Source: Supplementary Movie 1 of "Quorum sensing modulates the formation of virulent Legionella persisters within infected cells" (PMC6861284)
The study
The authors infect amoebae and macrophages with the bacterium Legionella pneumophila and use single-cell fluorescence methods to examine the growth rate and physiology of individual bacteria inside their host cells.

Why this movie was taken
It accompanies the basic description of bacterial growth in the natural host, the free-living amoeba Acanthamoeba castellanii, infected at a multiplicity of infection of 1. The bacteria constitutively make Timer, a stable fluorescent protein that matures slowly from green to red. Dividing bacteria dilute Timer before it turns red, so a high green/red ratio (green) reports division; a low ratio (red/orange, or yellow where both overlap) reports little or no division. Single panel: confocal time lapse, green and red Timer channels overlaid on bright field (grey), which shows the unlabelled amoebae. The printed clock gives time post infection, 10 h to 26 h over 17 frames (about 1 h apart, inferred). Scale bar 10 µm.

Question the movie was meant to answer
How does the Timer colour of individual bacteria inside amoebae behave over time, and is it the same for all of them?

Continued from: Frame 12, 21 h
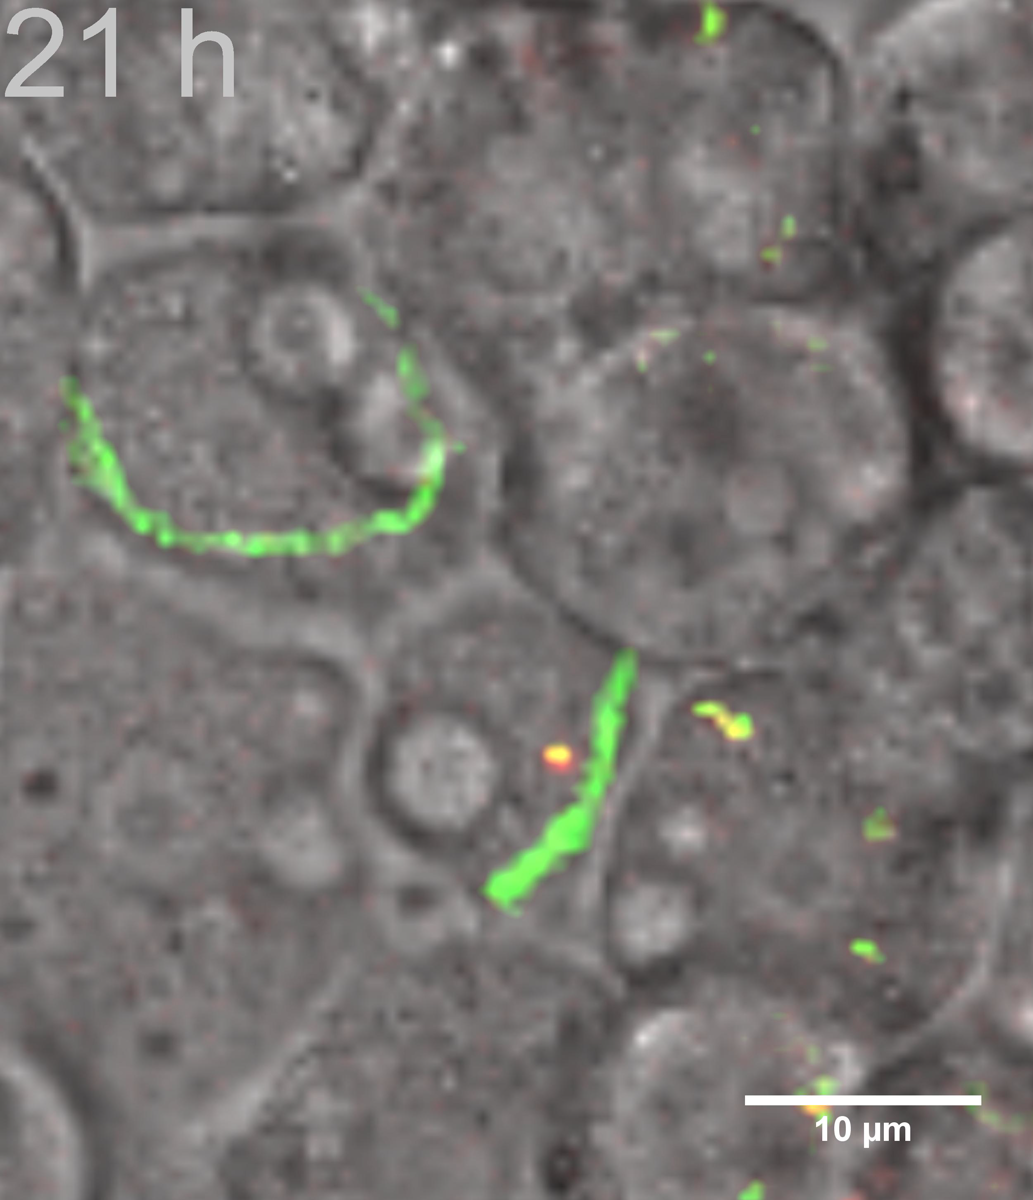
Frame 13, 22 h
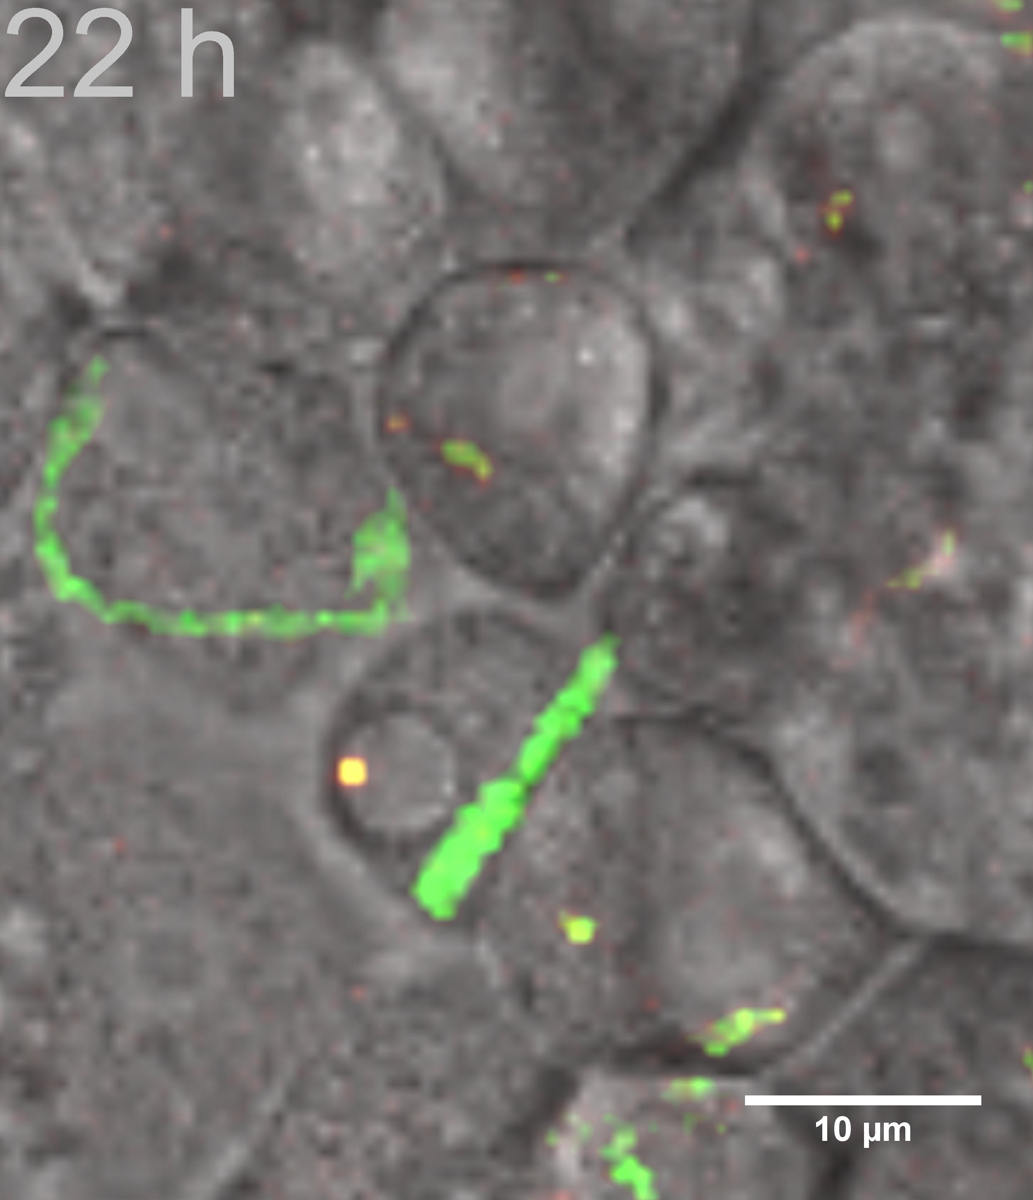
The fast lineage in the ovoid amoeba has visibly expanded again, mainly in width. Its chain spans about 13 µm, up from 12, and one half has thickened from roughly 1.5 to over 2 µm, with rod-sized bumps suggesting several bacteria side by side. Mature Timer stays low, so division still outpaces maturation. The chain's projected area rises by over 40% in this hour after none in the last, so straightening into the optical plane probably adds to true growth. It pinches near its middle, perhaps between two bundles in one vacuole or in two.

The compact focus now lies at the far rim of the clear vacuole, about 6 µm from the chain. It remains single and rich in mature Timer, so this longer passage again looks like transport by the host rather than growth.

The upper amoeba's chain still follows about 28–30 µm of its periphery, but one end broadens into a fainter patch. The bacteria may form a curved sheet there, with the thin chain being its optical section. Bacteria in neighbouring hosts keep intermediate ratios, though hourly crawling makes their identities uncertain. The hosts show no lysis.

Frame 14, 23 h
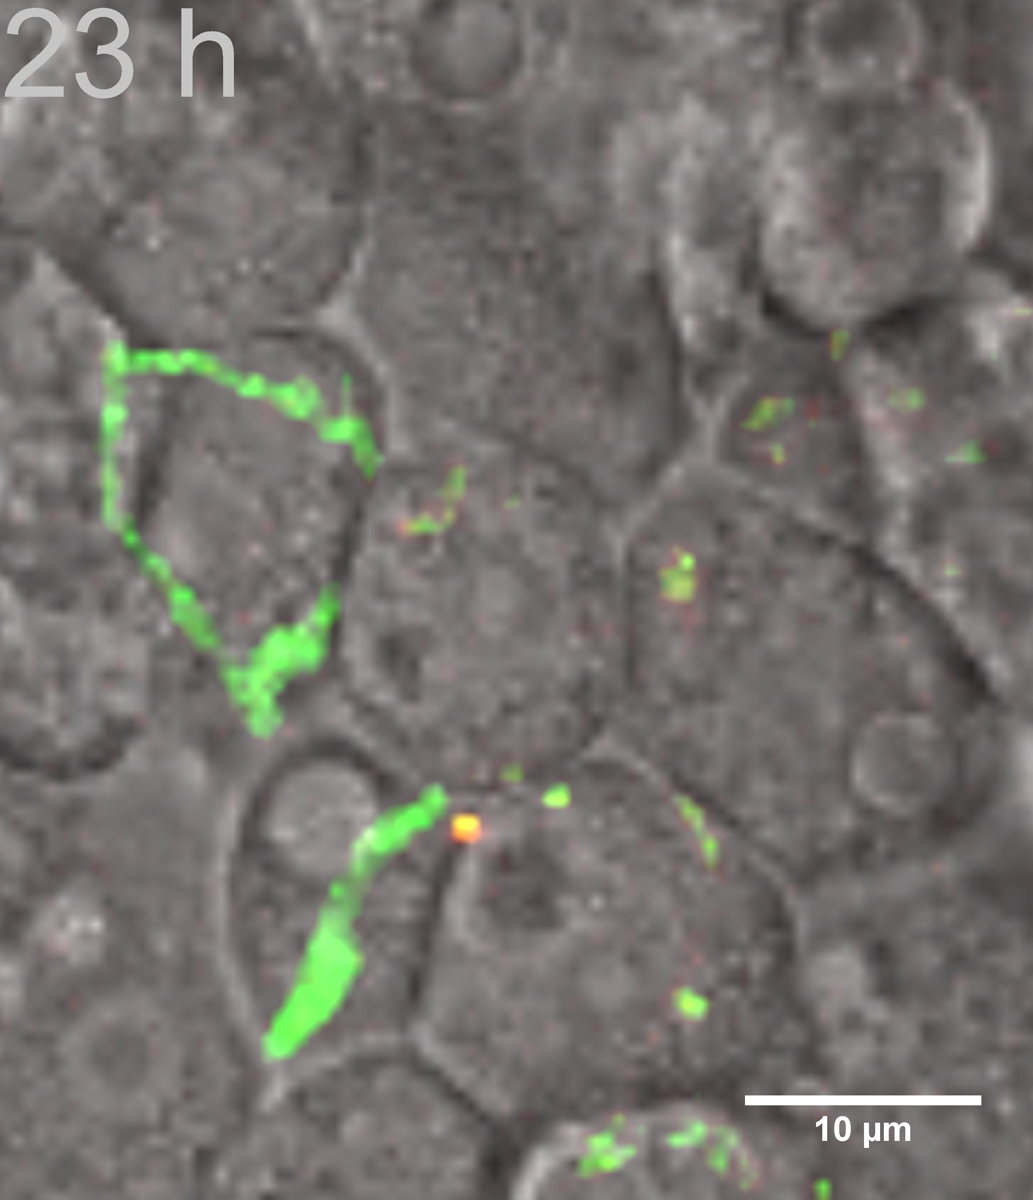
The upper amoeba's fast lineage now nearly encircles its host's interior. Its visible chain spans about 34 µm, up from 28–30, and follows the cell's angular outline with a gap on one side. Mature Timer stays low, so division probably contributed. Host reshaping may also have brought more of the lineage into this plane, as a curved sheet of bacteria would allow.

In the ovoid amoeba, the chain stays near 13–14 µm but bends around the clear vacuole. It thins and dims between two thicker bundles, close to the earlier pinch, so it may be separating there or dipping out of focus; no clear growth shows this hour.

The compact focus has crossed the host, from the far rim of the clear vacuole to within roughly 1 µm of the chain's tip, a shift of about 8 µm relative to the vacuole, yet remains single and rich in mature Timer. It now lies at the border with the adjacent amoeba, making its host uncertain. Neighbouring bacteria remain scattered with intermediate ratios, and the hosts show no lysis.

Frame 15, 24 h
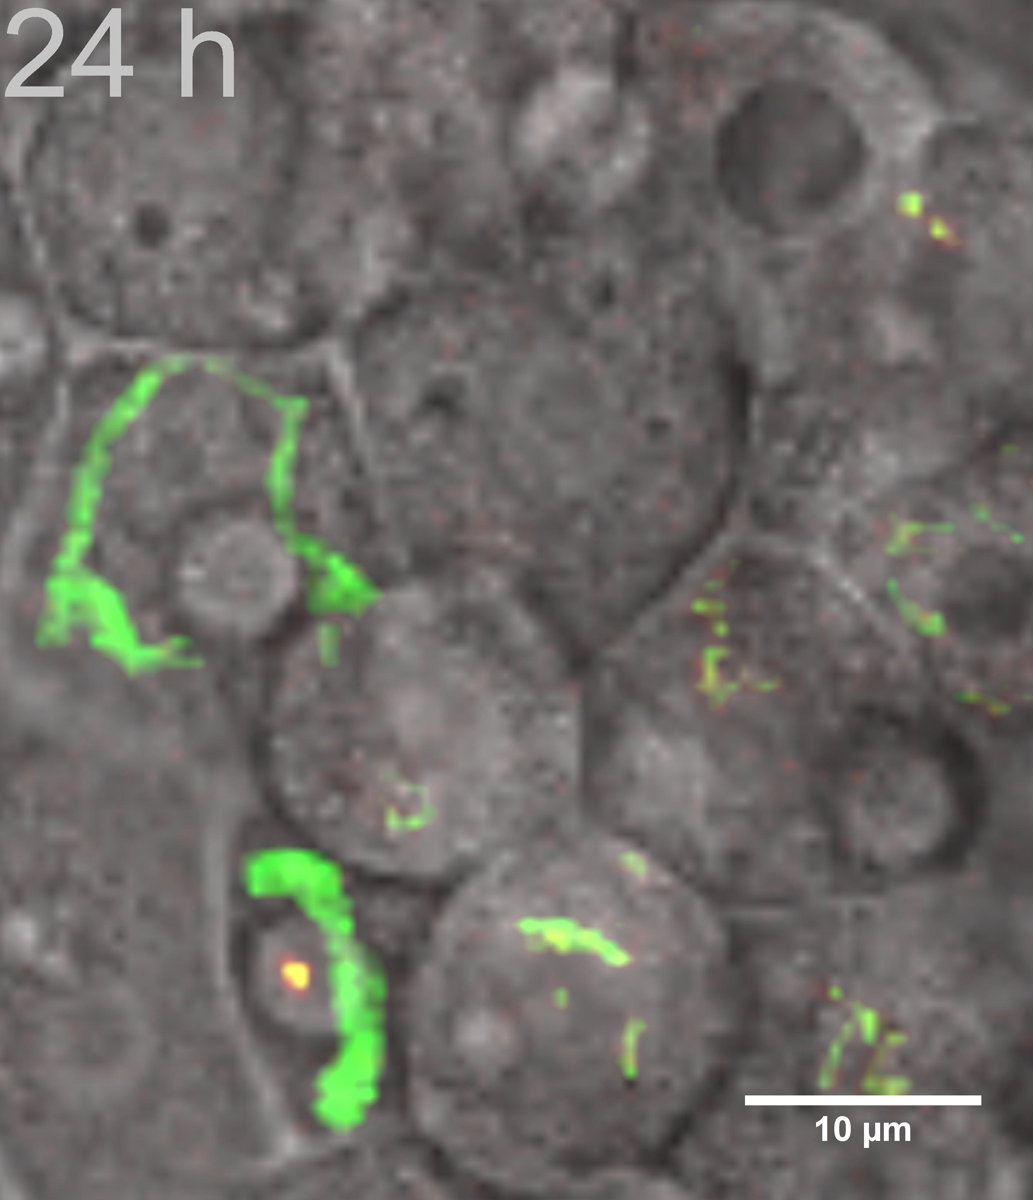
The ovoid amoeba still supports two opposite bacterial states. Its fast lineage remains low in mature Timer and now forms a continuous curved band about 14 µm long, roughly 2 µm wide along most of its length. The thin stretch between the two bundles has filled in, so last note's possible separation was more likely daughters dipping out of focus. Further packing by division may contribute.

The compact focus is back well inside this host, making it the likelier owner. It stays single and rich in mature Timer while overlying a rounded compartment about 4 µm across. This is probably the host's clear vacuole, the only one in view there and of matching size and dark outline. The focus already overlay that vacuole's rim at 17 and 22 h and moved off it, so it more likely passes above or below than lies inside, though one optical plane cannot exclude confinement in a digestive vacuole.

The upper amoeba's lineage is still about 33 µm long, redraped around a clear vacuole. In the adjacent amoeba, a 4–5 µm row with an intermediate ratio probably came into focus, since one hour's growth is too little. That host looks rounder, but none visibly lyses.

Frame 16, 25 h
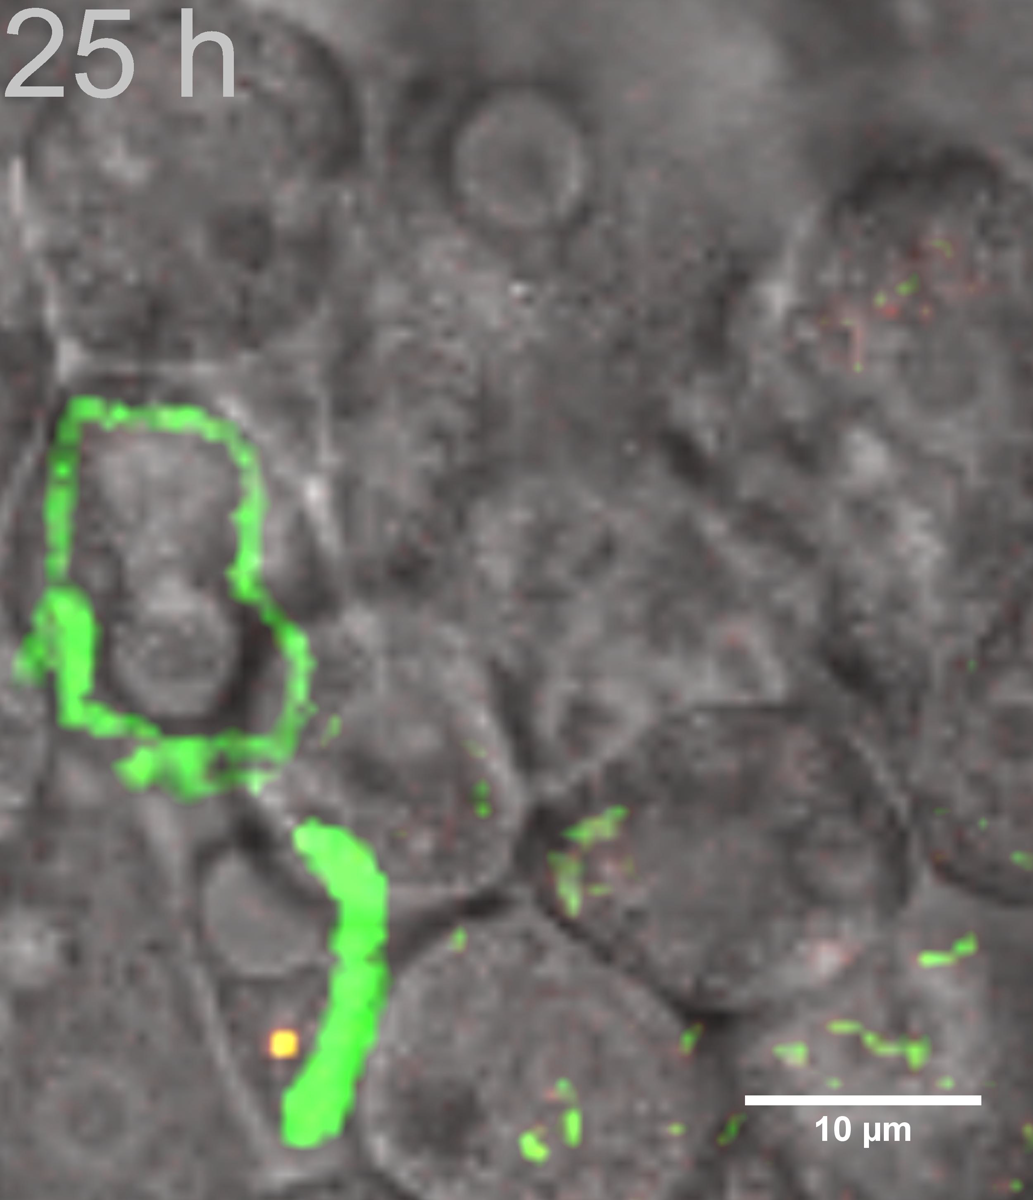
The upper amoeba's fast lineage now forms a nearly closed loop around much of the host's interior, including its clear vacuole. The visible contour is about 44 µm, up from 33, and the gap at its base has filled with bacteria. Mature Timer remains low, so recent division still outpaces maturation, but a one-third gain in one plane could also come from the host reshaping around a curved sheet of bacteria.

In the ovoid amoeba, the chain stays near 14–15 µm but is now more evenly thick, a little over 2 µm, and its projected area is about a quarter larger, consistent with daughters packing side by side. The compact focus, still single and rich in mature Timer, has separated from the clear vacuole and lies about 3 µm beyond its edge, as expected if it had only been passing above or below.

Neighbouring hosts still hold scattered short rods, some with younger Timer, while a few faint foci dominated by mature Timer persist. No host visibly lyses.

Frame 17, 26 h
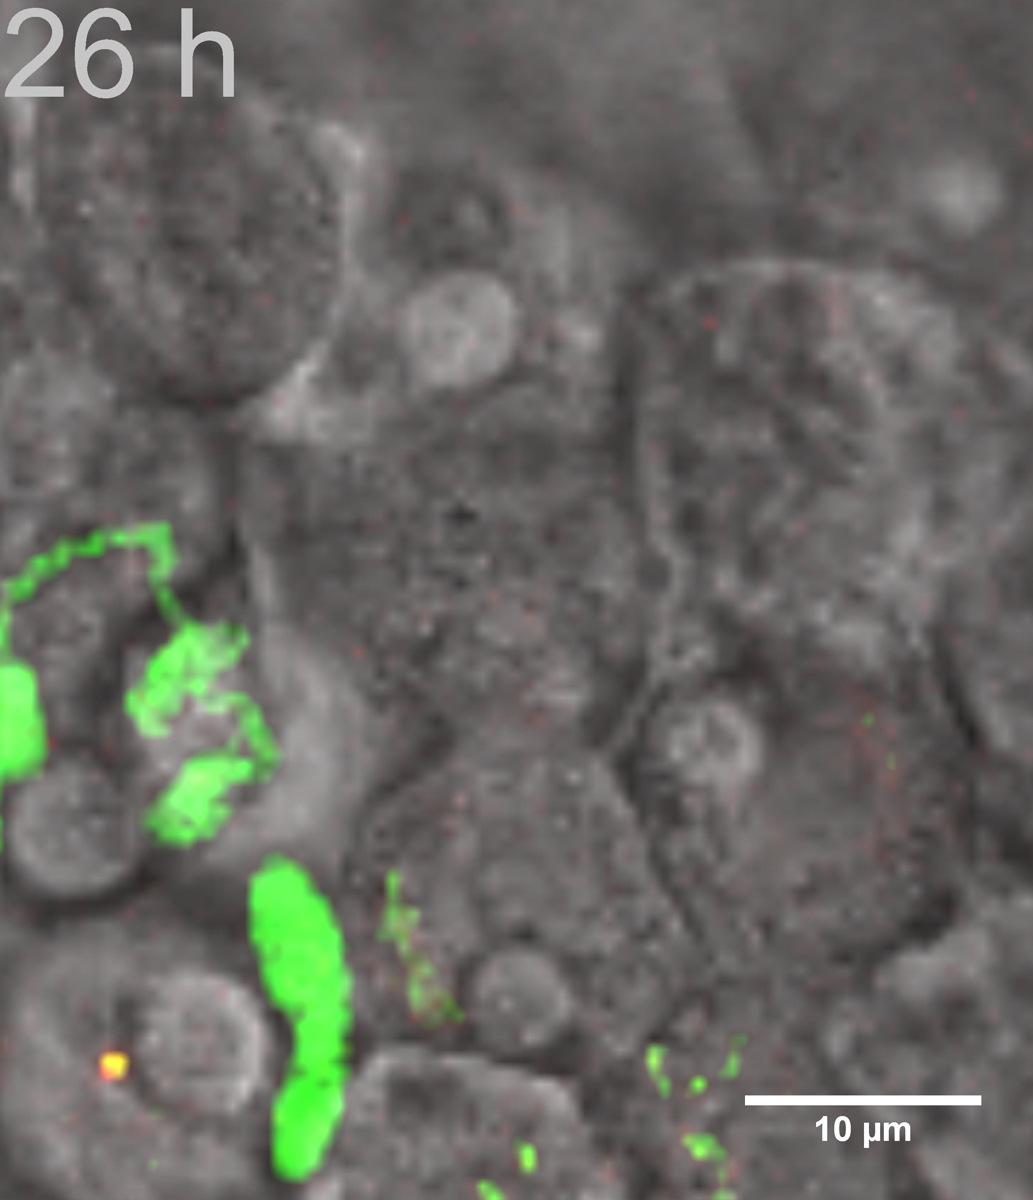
The upper amoeba's fast lineage has rearranged rather than simply grown. A thin arch of bacteria still crosses the host, a thick patch remains on one flank, and the opposite side is now thrown into two broad, folded patches, each about 3 µm wide and joined by a thin strand. The loop no longer closes around the clear vacuole, but the host is partly out of the field, so the lineage's full extent cannot be judged. The folds strengthen the curved-sheet idea: as the host reshapes, the same vacuole is probably folding or being cut more obliquely. Mature Timer stays low, so the new shape is no sign of growth arrest.

The ovoid amoeba's chain keeps its length of about 14 µm while one half thickens from a little over 2 to about 3.5 µm, consistent with daughters packing sideways, though tilt could add to it. The compact focus now lies beyond the clear vacuole, about 7 µm from the chain. Its area and total mature Timer are about what they were at 12 h, so it shows no division over 14 hours, whether arrested or dead.

A neighbouring row keeps an intermediate ratio. The movie thus ends with divergent bacterial fates, no visible host lysis, and no clear shift of fast lineages back to non-growth.

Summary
*Legionella pneumophila* grows inside amoebae in a vacuole known from other work to avoid lysosomes and associate with the ER (PMC6299486). Timer reports growth because dividing bacteria dilute the protein before it matures. At 10 h the few intracellular bacteria retained much mature Timer, suggesting lag or early growth. By 11–12 h one lineage in the ovoid amoeba had lengthened and begun losing mature Timer. Its chain reached about 9 µm by 14 h and 15 µm by 18 h, then mainly thickened, to about 3.5 µm in places by 26 h, as daughters probably packed side by side. Its projected area rose about fourfold from 18 to 26 h, while its displayed mature-to-young ratio fell from about 1 at 12 h to 0.4 at 18 h and 0.1 by 25–26 h. A second fast lineage, in view from 16 h, draped around its host's interior by 23–25 h and was partly folded, and partly out of the field, at 26 h. Meanwhile a compact focus beside the first lineage stayed single and rich in mature Timer, with no lasting change in area or total mature signal from 12 to 26 h. Neighbouring hosts held scattered bacteria, many with intermediate ratios and a few dominated by mature Timer. No host visibly lysed, and fast lineages showed no clear return to non-growth. Hourly crawling makes host identities, particularly early ones, probable rather than certain.

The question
Timer behaviour is not the same for all bacteria. All start rich in mature Timer (10 h); some lineages then shift strongly toward the young form as they expand, others reach intermediate ratios, and at least one focus barely changes. Frames at 16, 21, 24 and 26 h show this best, with growing and apparently non-growing bacteria side by side in the same amoeba. The movie answers clearly that colours diverge, but only partly how each bacterium behaves, because a single optical plane and hourly frames prevent reliable tracking. It cannot give the frequency of non-growers, their viability or the cause of divergence.

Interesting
The compact focus keeps young Timer alongside the mature form through 26 h. Other work describes both forms accumulating in non-growing cells (PMC10434508), so this is expected of a non-grower and does not prove continued synthesis. Its bright core also saturates the display in both channels, which could hide modest changes. Viability remains open here, although in the study's second movie sorted non-growers given fresh amoebae shift to young Timer within about nine hours, so at least some such bacteria are alive. An inducible second reporter plus regrowth of this kind of focus would test it.

Fast lineages form chains or curved bands along the host's edge rather than round clusters. One deformable vacuole, shaped by the cytoplasm or cytoskeleton, could explain this. The shape is clear, the cause a guess; three-dimensional imaging with vacuole-membrane and actin markers, plus actin or microtubule inhibitors, would help.

The ovoid amoeba's chain is faint at 16 h but bright in young Timer by 21–26 h. Packing could explain this, as could rising synthesis or slowing growth, since young Timer would accumulate before maturing. The mature form has not risen with it, which argues against prolonged slowing but not a recent one. Confidence is low; per-bacterium volumetric measurements with a division marker, continued beyond 26 h, would separate these.

